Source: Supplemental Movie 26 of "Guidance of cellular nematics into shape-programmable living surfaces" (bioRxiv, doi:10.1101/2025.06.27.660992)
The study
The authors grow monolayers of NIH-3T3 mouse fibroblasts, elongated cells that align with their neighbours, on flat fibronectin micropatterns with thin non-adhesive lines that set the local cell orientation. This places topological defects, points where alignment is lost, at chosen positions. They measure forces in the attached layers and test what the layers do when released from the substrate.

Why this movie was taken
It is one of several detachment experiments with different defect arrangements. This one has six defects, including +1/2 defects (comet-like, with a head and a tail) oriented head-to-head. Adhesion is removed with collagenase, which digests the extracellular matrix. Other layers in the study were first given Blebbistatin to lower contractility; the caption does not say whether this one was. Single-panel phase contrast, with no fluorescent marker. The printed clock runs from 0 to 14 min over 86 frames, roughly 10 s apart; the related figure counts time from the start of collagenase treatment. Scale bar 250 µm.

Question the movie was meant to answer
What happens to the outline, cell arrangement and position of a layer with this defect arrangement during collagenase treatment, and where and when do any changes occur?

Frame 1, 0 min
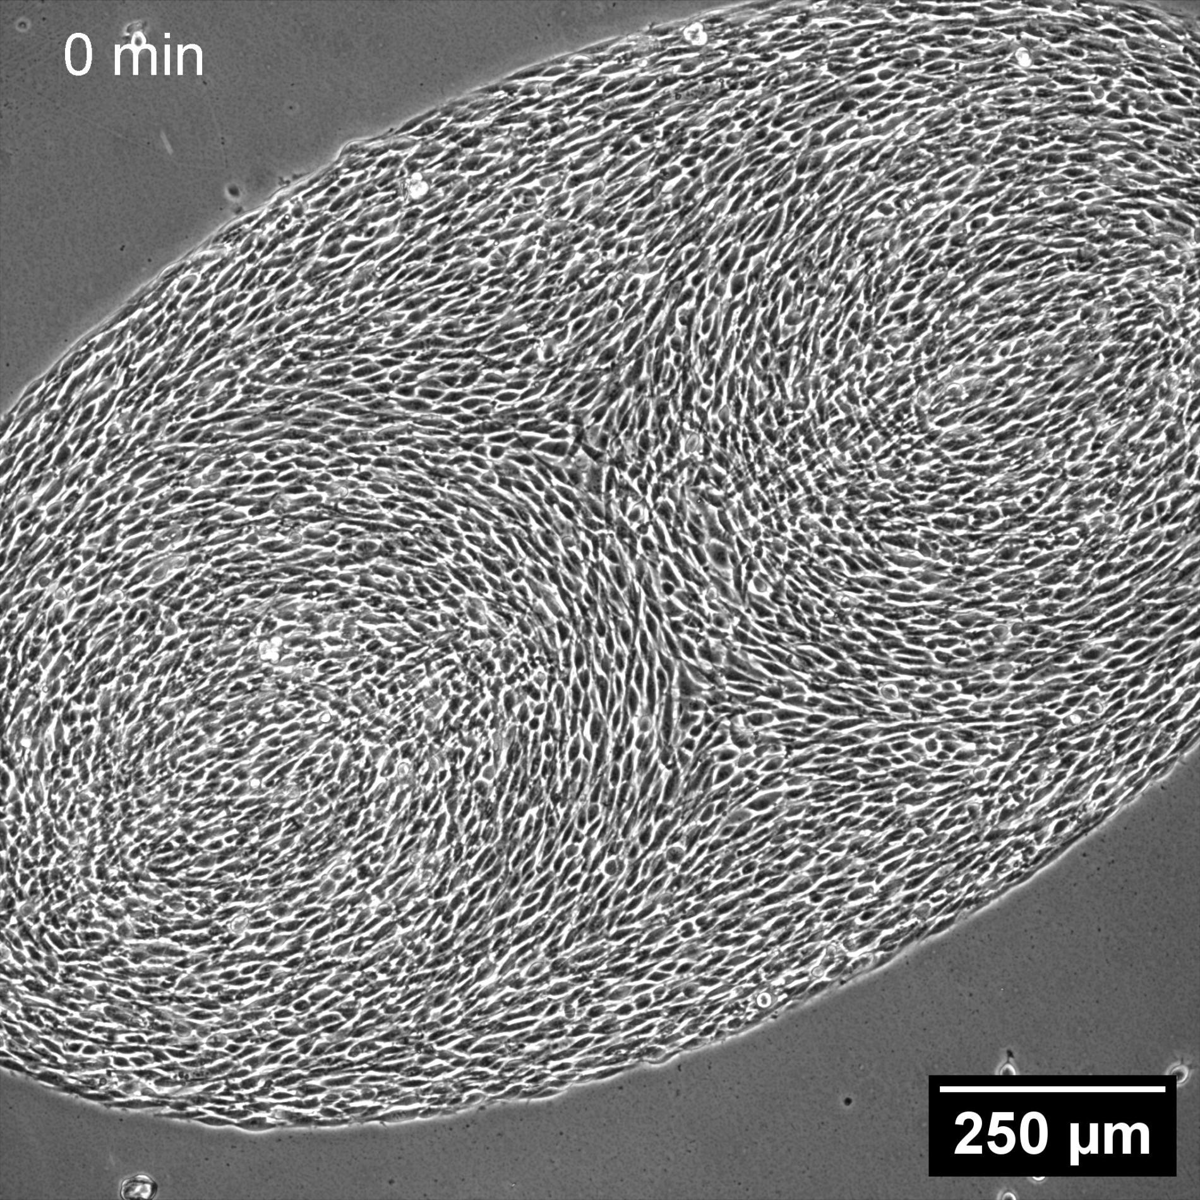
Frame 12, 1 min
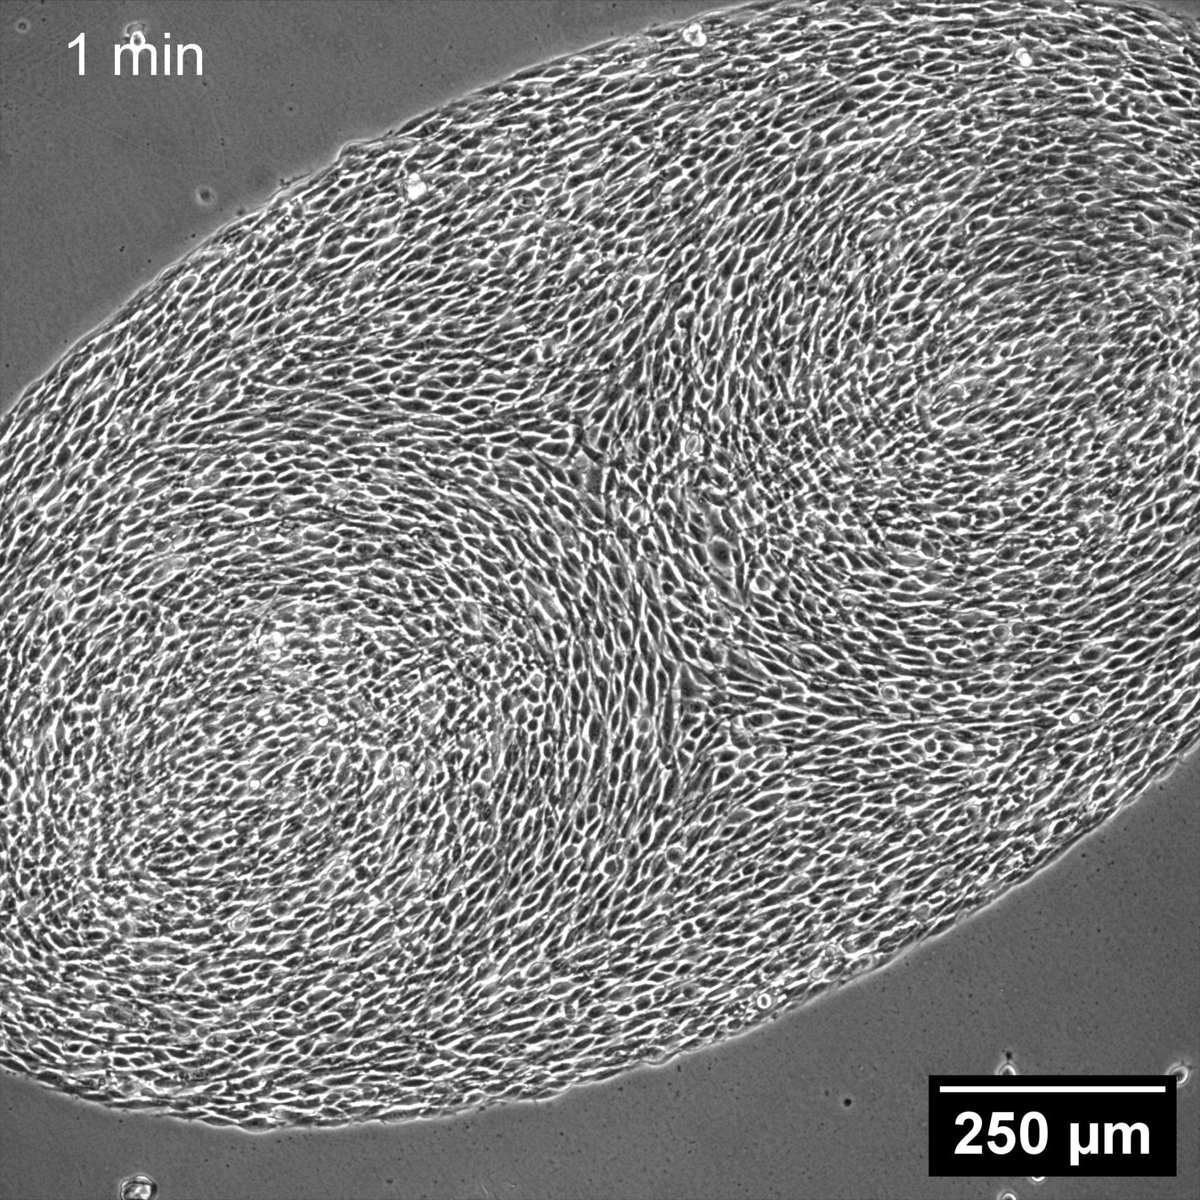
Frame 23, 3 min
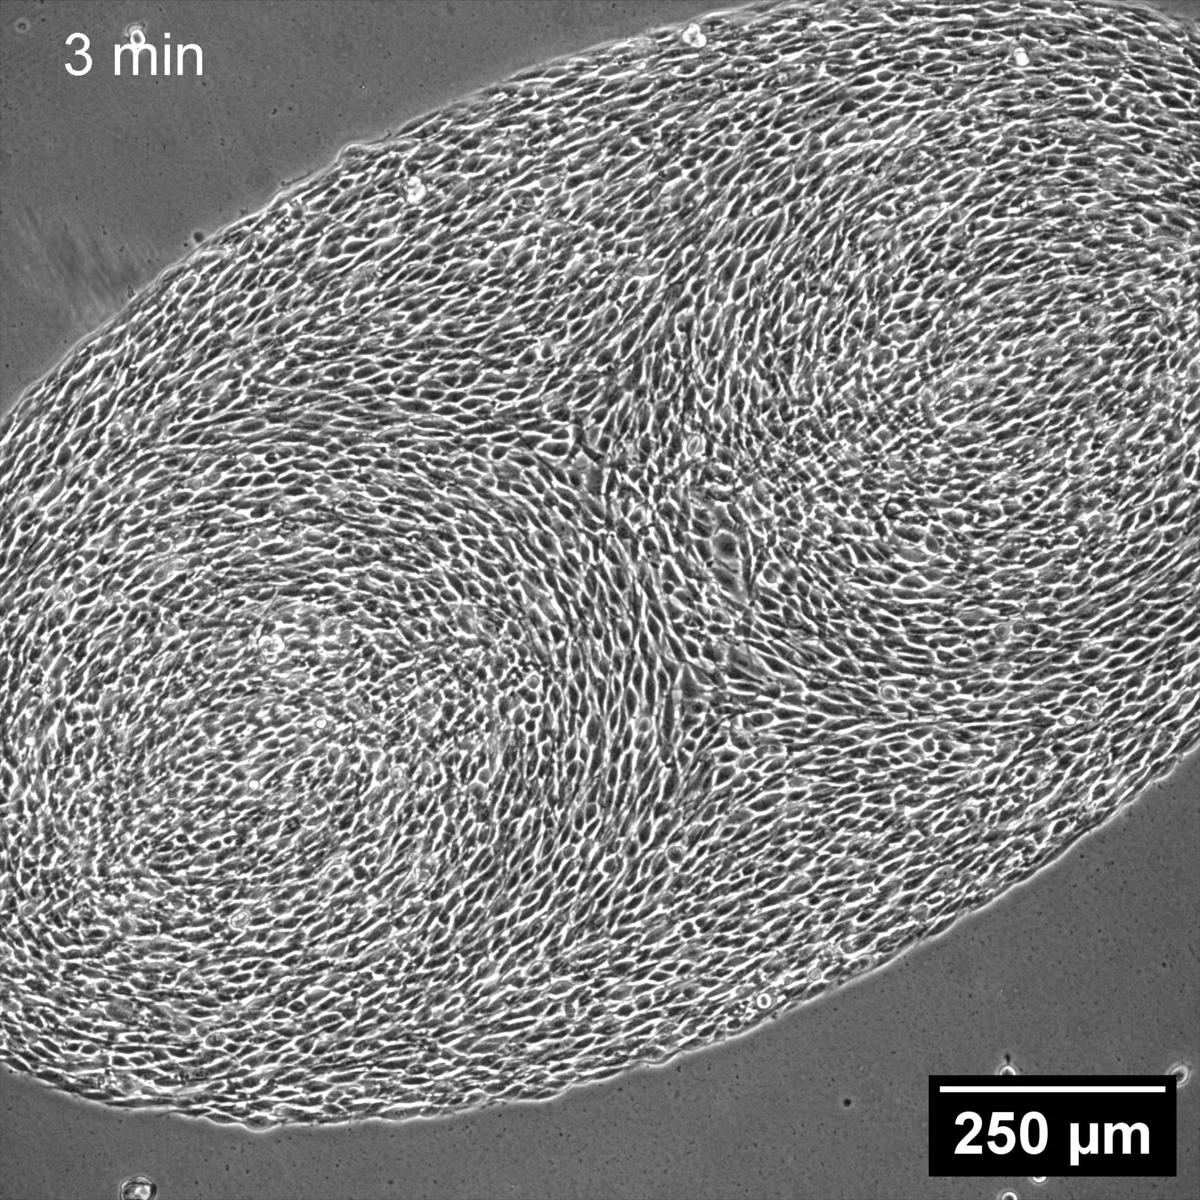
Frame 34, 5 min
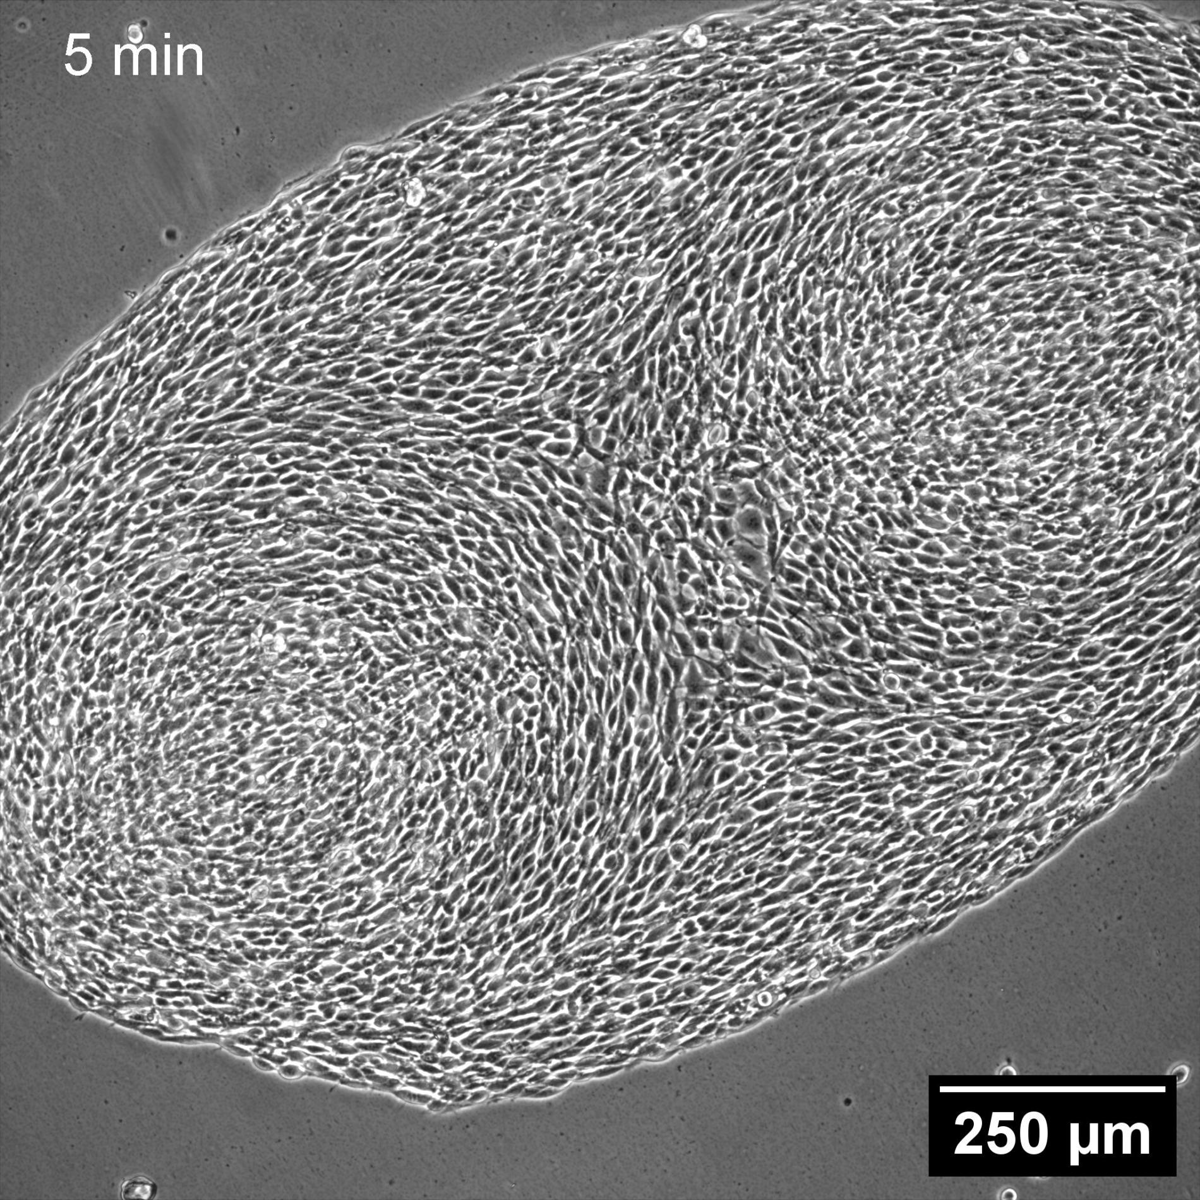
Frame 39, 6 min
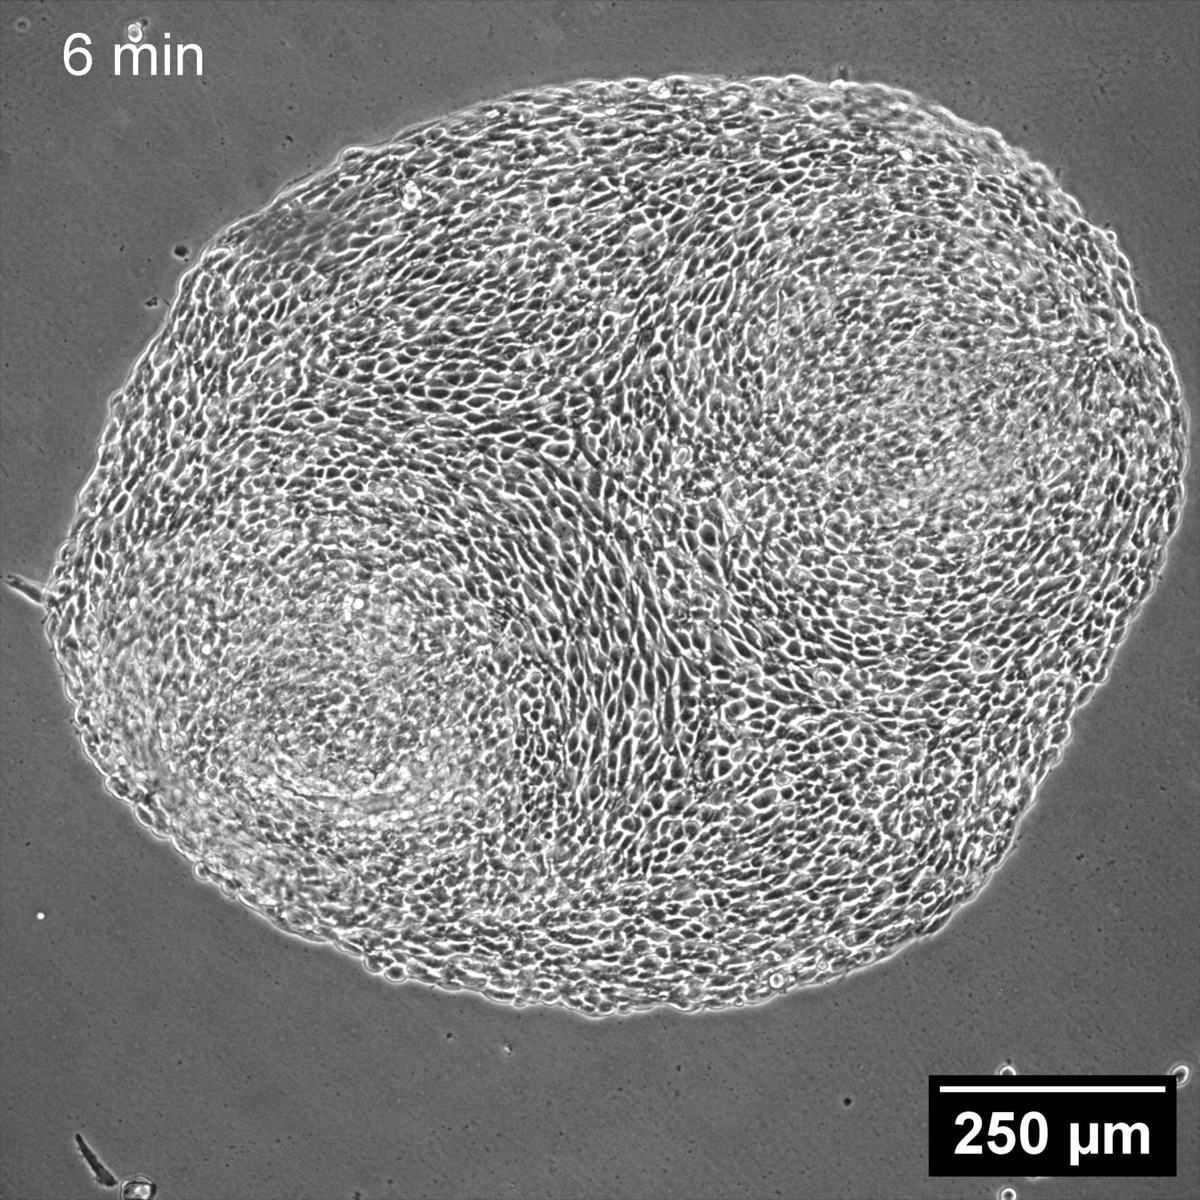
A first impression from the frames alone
Internal slip toward the tail at the head-to-head defects begins minutes before the margin releases. Seen: from the first minute the cells arched around both inner heads slide away from the waist toward their own cores, while the margin, trefoils and crosswise waist cells stay nearly still; the edge recoils only around frames 33-34. Known: contractile nematics drive +1/2 cores toward the tail. Inference: the attached layer stores defect-set tension, and weakened anchorage yields first where that load is highest. The interior would then fail before the free edge, where enzyme access might be expected to be easiest. Uneven matrix loosening could also explain it.

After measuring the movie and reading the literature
Cell sheet slips at defects before visible edges
In one patterned fibroblast sheet treated with an enzyme that loosens it, patches at the heads of two comet-shaped alignment defects inside the sheet creep toward the comets' tails for minutes while the edges in view hardly move.

Cells in this fibroblast layer pull along their own alignment. At a comet-shaped +1/2 defect the pulls do not cancel, so the adhesions there carry a net load from head to tail. The first reader saw cells at two inner heads slide tailward before the edge let go.

Three tests are missing: velocity before the enzyme, traction of this layer, and a second movie of this layout. Cause and mechanism are therefore inferred.

The slip itself is real, in 2 of 2 inner heads of one layer. From frame 2 to 22 the north-east head moved north-east in 20 of 20 intervals and the south-west head moved south-west in 20 of 20, while the waist was split 9 to 11. Over frames 2-12 the heads moved 6.1 and 5.4 µm; waist, trefoils and visible long edges moved 0.3 µm or less.

Details need correcting. Only one head, the north-east, breaks loose, around frames 19-24, reaching 1,400 µm/h over a patch that grows about tenfold. It drags part of the waist. The bottom edge starts locally near frame 26. The outer head creeps too, more slowly. The slip's start is not recorded and the outer tips are out of view.

Of five other movies, one is a partial repeat. In S11 both heads creep tailward from about frame 13 to 61, peaking at the cores, while top and bottom edges move little. But frames 2-7 run the opposite way, and the head-side frame border moves at 17-61% of the peak, so edge and interior are not cleanly ordered. In S24 and S21 the edge and heads, close together, move at once. None of 7 unconfined +1/2 cores (2 in S4, 5 in S2) moved clearly tailward before release or fracture.

The best explanation is that weakened adhesion yields first where traction is greatest. In the paper's maps of other layers traction peaks at +1/2 cores, whereas tension peaks between the tails. Traction fits the slip sites better. The main rival is flow already under way: myoblasts do this at stationary defects, but at 10-20 µm/h, and in S11 the tailward motion begins after recording starts.

The paper already says defects initiate retraction and plots head-to-tail velocity after detachment. Its panels for this movie start at 6 min, and Fig. 7 shows only the final shape. What is left as new is the slow stage before the visible edge moves: a modest extension of known behaviour.

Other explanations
1. Flow to +1/2 heads already under way before collagenase (about 20%). For: same geometry published (PMC10019763); no onset recorded here. Against: published speeds are about 10-20 µm/h versus roughly 160-340 µm/h here before breakaway; NE speeds up; S11 tailward motion begins after the recording starts. 
2. Uneven matrix loosening as the sole cause (about 10%; may add to the main one). For: NE and SW differ about 6-fold in frames 22->32. Against: both patches sit on heads, and S11 peaks at both cores. 
3. Relaxation of the soft surface after Blebbistatin (about 4%). Against: runs opposite to traction (Movie S3 caption), as S4 before release does. S11 frames 2->7 may also be this, or a disturbance at addition; unresolved. Whether this layer had Blebbistatin is not stated. 
4. Edges out of view pulling the interior (about 4%). Against: the patches are islands with nearly still cells around them in frames 2-22. 
5. Drift, focus or compression (about 2%). Against: opposite motion in 20 of 20 intervals, match correlation 0.96-1.0 to frame 35, streaks visible in the kymograph.

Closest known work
Nearest: the source preprint 10.1101/2025.06.27.660992 (opened): same defects, same head-to-tail direction, defects said to initiate retraction. What is left: the slow stage before the visible edge moves, its two separate islands, and the breakaway of one. 
PMC10019763, Crisscross multilayering of cell sheets (opened, passages): head cells flow to the core of stationary +1/2 defects in attached contractile myoblast layers; about 10-fold slower, spontaneous, over hours. 
PMC13274700, Actuation of Cell Layers in Three Dimensions (opened, passages): NIH-3T3 sheets on patterned PDMS; peeling is started with a blade and often begins at an edge or corner; integer defects, and no interior slip in the passages read. 
PMC13469578 (search result only, not opened): model of holes in cell layers linked to defect stresses.

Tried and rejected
Drift: background debris shifted up to about 1.75 px by frames 28-31 and was removed; residual sideways jitter of a few tenths of a pixel remains at the waist and trefoils. Interval 1->2 set aside. S4 defect map in a check had charge signs swapped; redone in a check. S21 repeats each image three times and its background vectors are flow spill-over, so it was read by eye. NW-edge contour finder too noisy; edge-strip tracking used. Tracking from frame 36 on is unreliable. My earlier reading of S11 as a clear repeat is withdrawn: it left out the reversed motion in frames 2->7 and the moving head-side border. 'Same slip in Blebbistatin-treated layers' is not a fair refuter: the authors use Blebbistatin before detachment, and Fig. 5B says so for the 2-defect layers.

